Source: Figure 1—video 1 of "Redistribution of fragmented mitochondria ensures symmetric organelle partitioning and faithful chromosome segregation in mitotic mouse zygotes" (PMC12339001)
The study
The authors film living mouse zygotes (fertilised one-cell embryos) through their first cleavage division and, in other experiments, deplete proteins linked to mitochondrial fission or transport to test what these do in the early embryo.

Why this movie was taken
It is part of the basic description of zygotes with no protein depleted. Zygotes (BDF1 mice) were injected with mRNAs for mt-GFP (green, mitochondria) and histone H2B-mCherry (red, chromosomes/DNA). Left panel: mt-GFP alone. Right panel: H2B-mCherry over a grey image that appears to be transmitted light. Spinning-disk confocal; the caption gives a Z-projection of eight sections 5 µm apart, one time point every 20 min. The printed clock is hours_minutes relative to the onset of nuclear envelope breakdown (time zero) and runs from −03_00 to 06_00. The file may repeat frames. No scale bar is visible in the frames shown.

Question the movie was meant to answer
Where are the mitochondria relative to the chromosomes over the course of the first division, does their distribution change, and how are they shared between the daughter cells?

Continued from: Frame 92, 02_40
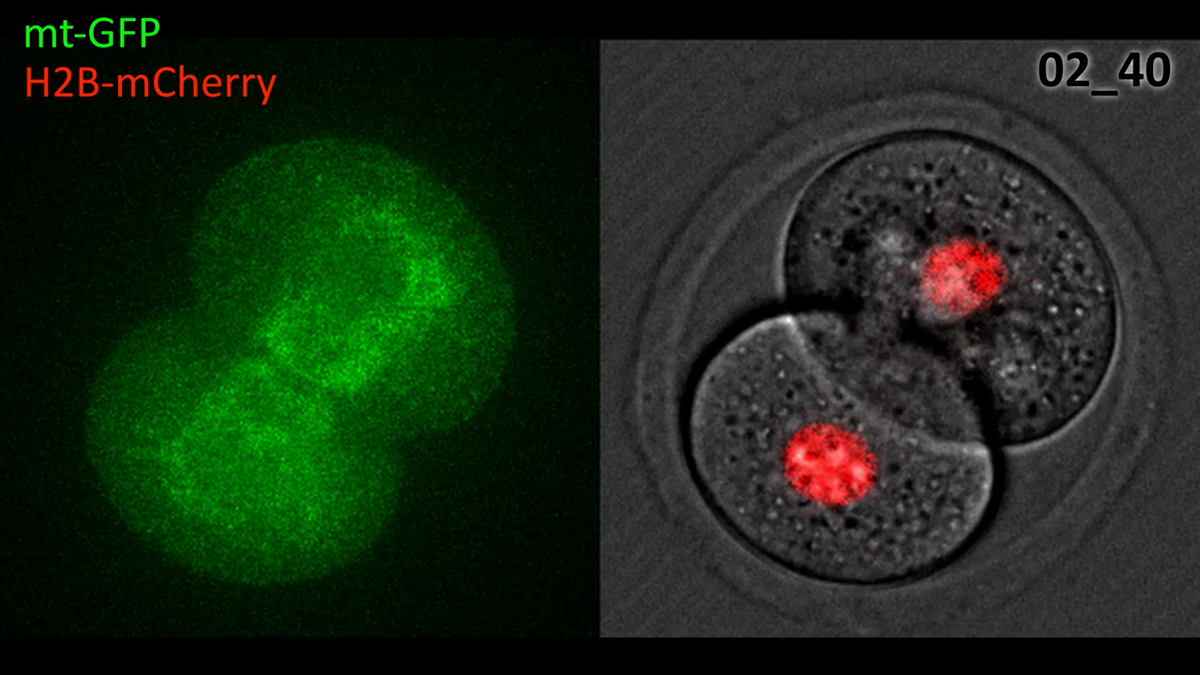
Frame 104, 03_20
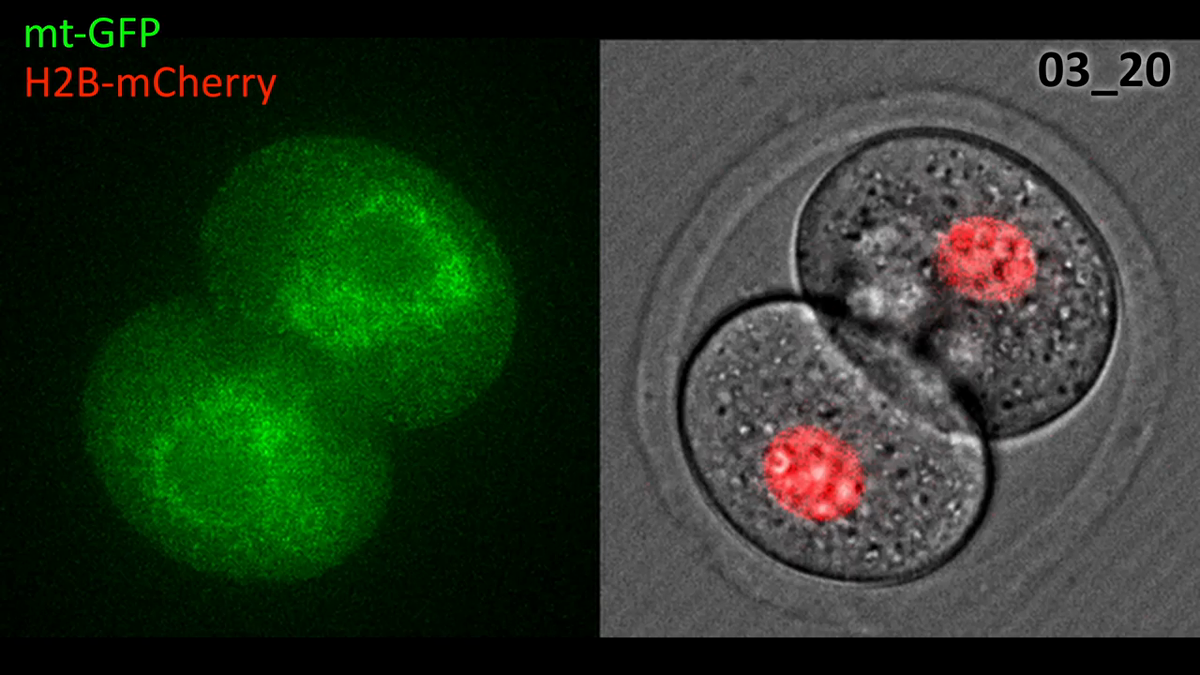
The embryo has entered its two-cell interphase, and both daughters are rebuilding nuclei and arranging mitochondria around them. The nuclei gain about a quarter to a third in projected area and move apart by roughly a fifth more, each ending off-centre on the far side of its cell from the sibling. Their H2B-mCherry becomes more textured, and one nucleus gains a clear ringed body, probably chromatin around a re-forming nucleolar precursor body. This fits continued nuclear import and decondensation.

Mitochondria thin out along the new cell boundary, and mt-GFP surrounds a dim centre in each daughter, but the two patterns differ. In one daughter the clumps tighten into an uneven ring close to the nucleus, so mitochondria there are probably gathering, perhaps by dynein on interphase microtubules. In the other, whose signal was diffuse at 02_40, a cap builds steadily on the sibling-facing side until it is nearly twice as bright as the far side. That cap probably descends from the cleavage band, with the nucleus having moved away from the division plane faster than the mitochondria. Despite these shapes, mt-GFP per unit area is the same in both daughters and the projected total splits about 51 to 49, close to the ratio of their areas, which weakens the hint of unequal inheritance; depth and reporter variation still limit this.

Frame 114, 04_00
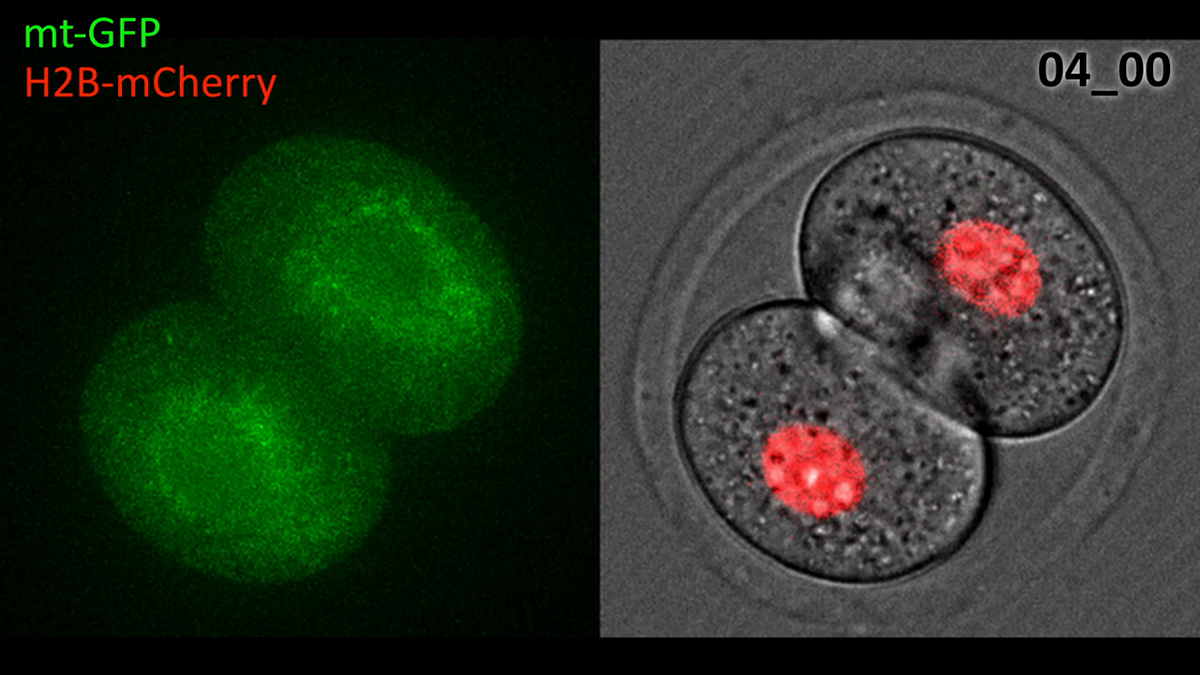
The two daughters remain in early interphase, probably G1 or early S phase, and their perinuclear mitochondrial stores hold steady while the clumps within one of them even out. In the daughter with the thick clumped ring, the contrast between its densest and sparsest sides falls from about 1.7-fold at 03_20 to 1.4-fold at 04_00, leaving a more uniform halo. In its sibling the cap on the side facing the division plane stays about twice as bright as the sparsest side. Mitochondria packed together by cleavage are probably spreading around the nucleus along interphase microtubules, sooner in one cell than in the other. The halo itself neither broadens nor weakens: mt-GFP beside the nuclei stays about 1.7 times the outer cytoplasm. The dimmer look at 04_00 affects both whole cells equally, by nearly a fifth, so it reflects exposure, focus or reporter level rather than mitochondria leaving the nuclei.

The nuclei barely move and enlarge little, so most reassembly is already done. The ringed body noted at 03_20 survives at 03_40 but gives way to a dark spot at 04_00; its bright ring may therefore have been partly refraction by the nucleolar precursor body, rather than chromatin alone.

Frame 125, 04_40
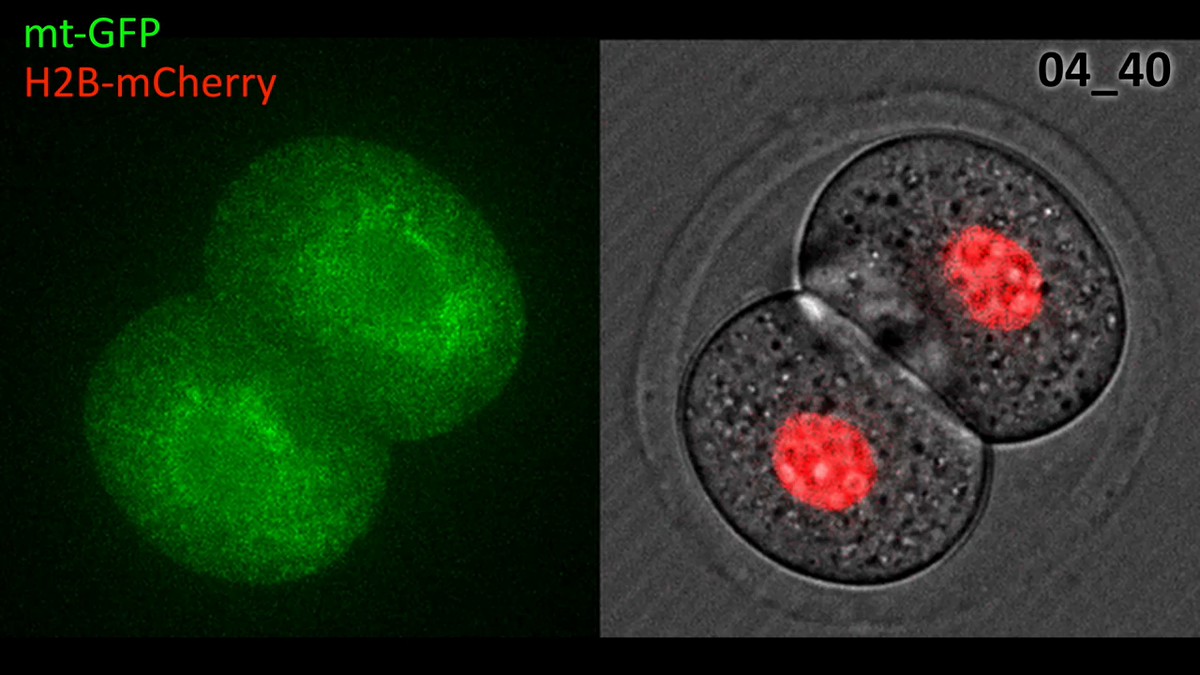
The two daughters are in early interphase, and the main change is that the lagging daughter evens out its mitochondria as its nucleus moves back toward the cell centre. Between 04_00 and 04_40 the contrast around that nucleus falls from about 2.1-fold to 1.5-fold, because the cap facing the sibling fades relative to the far side. Its nucleus shifts toward the sibling, into the mitochondria-rich side, and together the two nuclei close about 7% of the distance between them while the cells keep their spacing. The nucleus may be re-centred by interphase microtubules, as pronuclei are (PMC7864974), and would then reposition itself relative to its mitochondria; transport of mitochondria around the nucleus could contribute. In the other daughter the halo is largely maintained. In both, mt-GFP grades into a populated outer cytoplasm and stays sparse along the shared boundary.

mt-GFP returns by 04_20 to about its 03_20 level in both whole cells, so the dimness at 04_00 was a transient of imaging or focus rather than bleaching or organelle loss.

The nuclei keep their sizes closely. A small ringed body appears in one nucleus where a bright body lay before, away from the dark spot of 04_00. The same kind of body can thus look bright, ringed or dark, probably according to its depth.

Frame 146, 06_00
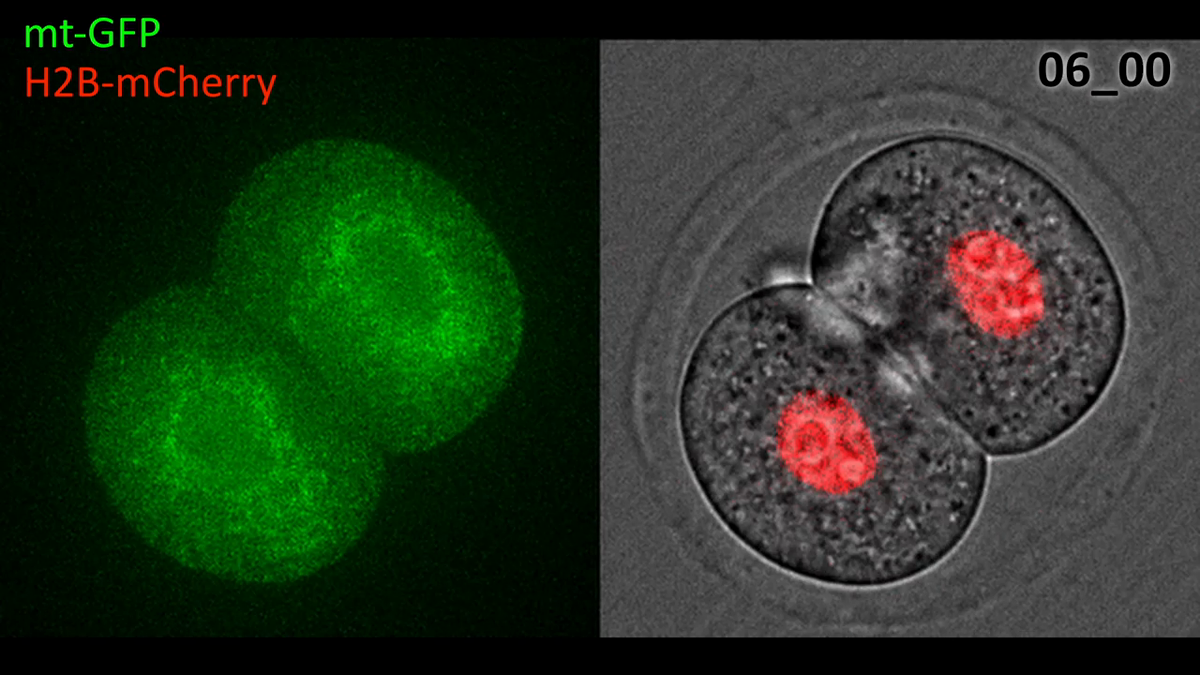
The two daughters remain in interphase, probably now in S phase given the time since division, although nothing here reports replication. Each keeps a stable perinuclear store of mitochondria, about 1.7 times denser than its outer cytoplasm, with few along the shared boundary. In one daughter the nucleus finishes moving to the cell centre, and the mitochondrial cap beside it disappears: the halo there becomes nearly even all round. In its sibling the nucleus stays off-centre and the halo keeps a mild bias to one side. The nuclei approach each other by a further 6%, mostly before 05_20, so part of the evening-out in the first daughter probably comes from the nucleus settling among its mitochondria, and part from local reshuffling on microtubules.

Inside one nucleus, a large ringed body becomes faintly visible by 05_00 and clear by 06_00, while the several small bodies dwindle to one other. These are probably fusing nucleolar precursor bodies surrounded by chromatin, though a change in depth could contribute.

Across the division, mitochondria already concentrated around the pronuclei surrounded the chromosomes, flanked the cleavage midzone, then re-formed a halo in both daughters. Both clearly inherit a share, and projected mt-GFP divides roughly 52 to 48, close to the ratio of their areas, but this projection cannot show that mitochondrial numbers are equal.

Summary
The zygote must keep its maternal mitochondria out of the spindle's way yet pass them to both daughters. At −03_00 mt-GFP is already about 1.7 times denser around two abutting pronuclei than in the outer cytoplasm, and by −00_40 the rim has sharpened only slightly, so this enrichment is mostly a standing arrangement. H2B-mCherry condenses into threads, first in one pronucleus, by 00_00. At 00_20, mitochondria still enclose two separate chromosome clusters, which join by 00_40 and form a shared plate from 01_00 to 01_40. The shell outlives the pronuclei, so it does not need intact envelopes; spindle microtubules, ER or actin may maintain it. Between 01_40 and 02_00 the chromosomes separate and the cell cleaves, with dense, unequal mitochondrial bands flanking the midzone. By 02_40 both daughters rebuild nuclei. By 03_20 one has a clumped mitochondrial ring and the other a cap facing its sibling. Both even out by 06_00, the second as its nucleus moves back to the cell centre, while average perinuclear enrichment holds steady. A large pool stays in the outer cytoplasm throughout.

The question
The movie answers this partly. It clearly shows that mitochondria are enriched around the genomes and that the pattern changes: a perinuclear shell (−03_00 to −00_40), a shell around the chromosomes (00_20 to 01_40), bands beside the midzone (02_00), and halos around both daughter nuclei (03_20 to 06_00). Both daughters inherit mitochondria (02_40 onward), and projected mt-GFP splits about 51 to 53 against 49 to 47, in line with their projected areas. That argues against a gross bias but does not prove equal sharing, because the projection is not a volume and mt-GFP brightness is not organelle number. Mitochondria at envelope breakdown itself are missed, since mt-GFP is unreadable at −00_20 and 00_00, probably from failed exposures. The forces responsible cannot be identified without labelled cytoskeleton or ER here; in a control zygote of the same study, labelled ER does form a ring around the spindle zone, which makes an ER barrier plausible.

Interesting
First, the two pronuclei condense out of step at 00_00. Maternal and paternal chromatin may respond differently to Cdk1, or one envelope may fail first. I am fairly confident of the asynchrony in this cell; its generality is unknown. Test: film many zygotes every few minutes with a lamin reporter and a parent-specific chromatin label.

Second, bright bodies in each pronucleus seem to merge (by −02_00 and −01_20), and in a daughter nucleus several small bodies give way to a large ringed one (05_00 to 06_00). Liquid-like nucleolar precursor bodies may coalesce and then re-form. My confidence is moderate, because depth could mimic fusion. Test: label NPM2 and image thin sections rapidly.

Third, the mitochondrial shell is lopsided from 00_20, with mt-GFP beyond one end of the plate at 1.8 times the cell mean and 1.5 at the other by 01_40, and the stronger band at 02_00 lies on that side. Because the furrow cuts across both bands, the lopsidedness need not bias inheritance, and the daughters' similar signal suggests it did not. My confidence is high for the unevenness in this cell and low for any bias. Test: measure mitochondrial volume in 3D and mtDNA in separated sisters, and disrupt actin or dynein acutely at metaphase.

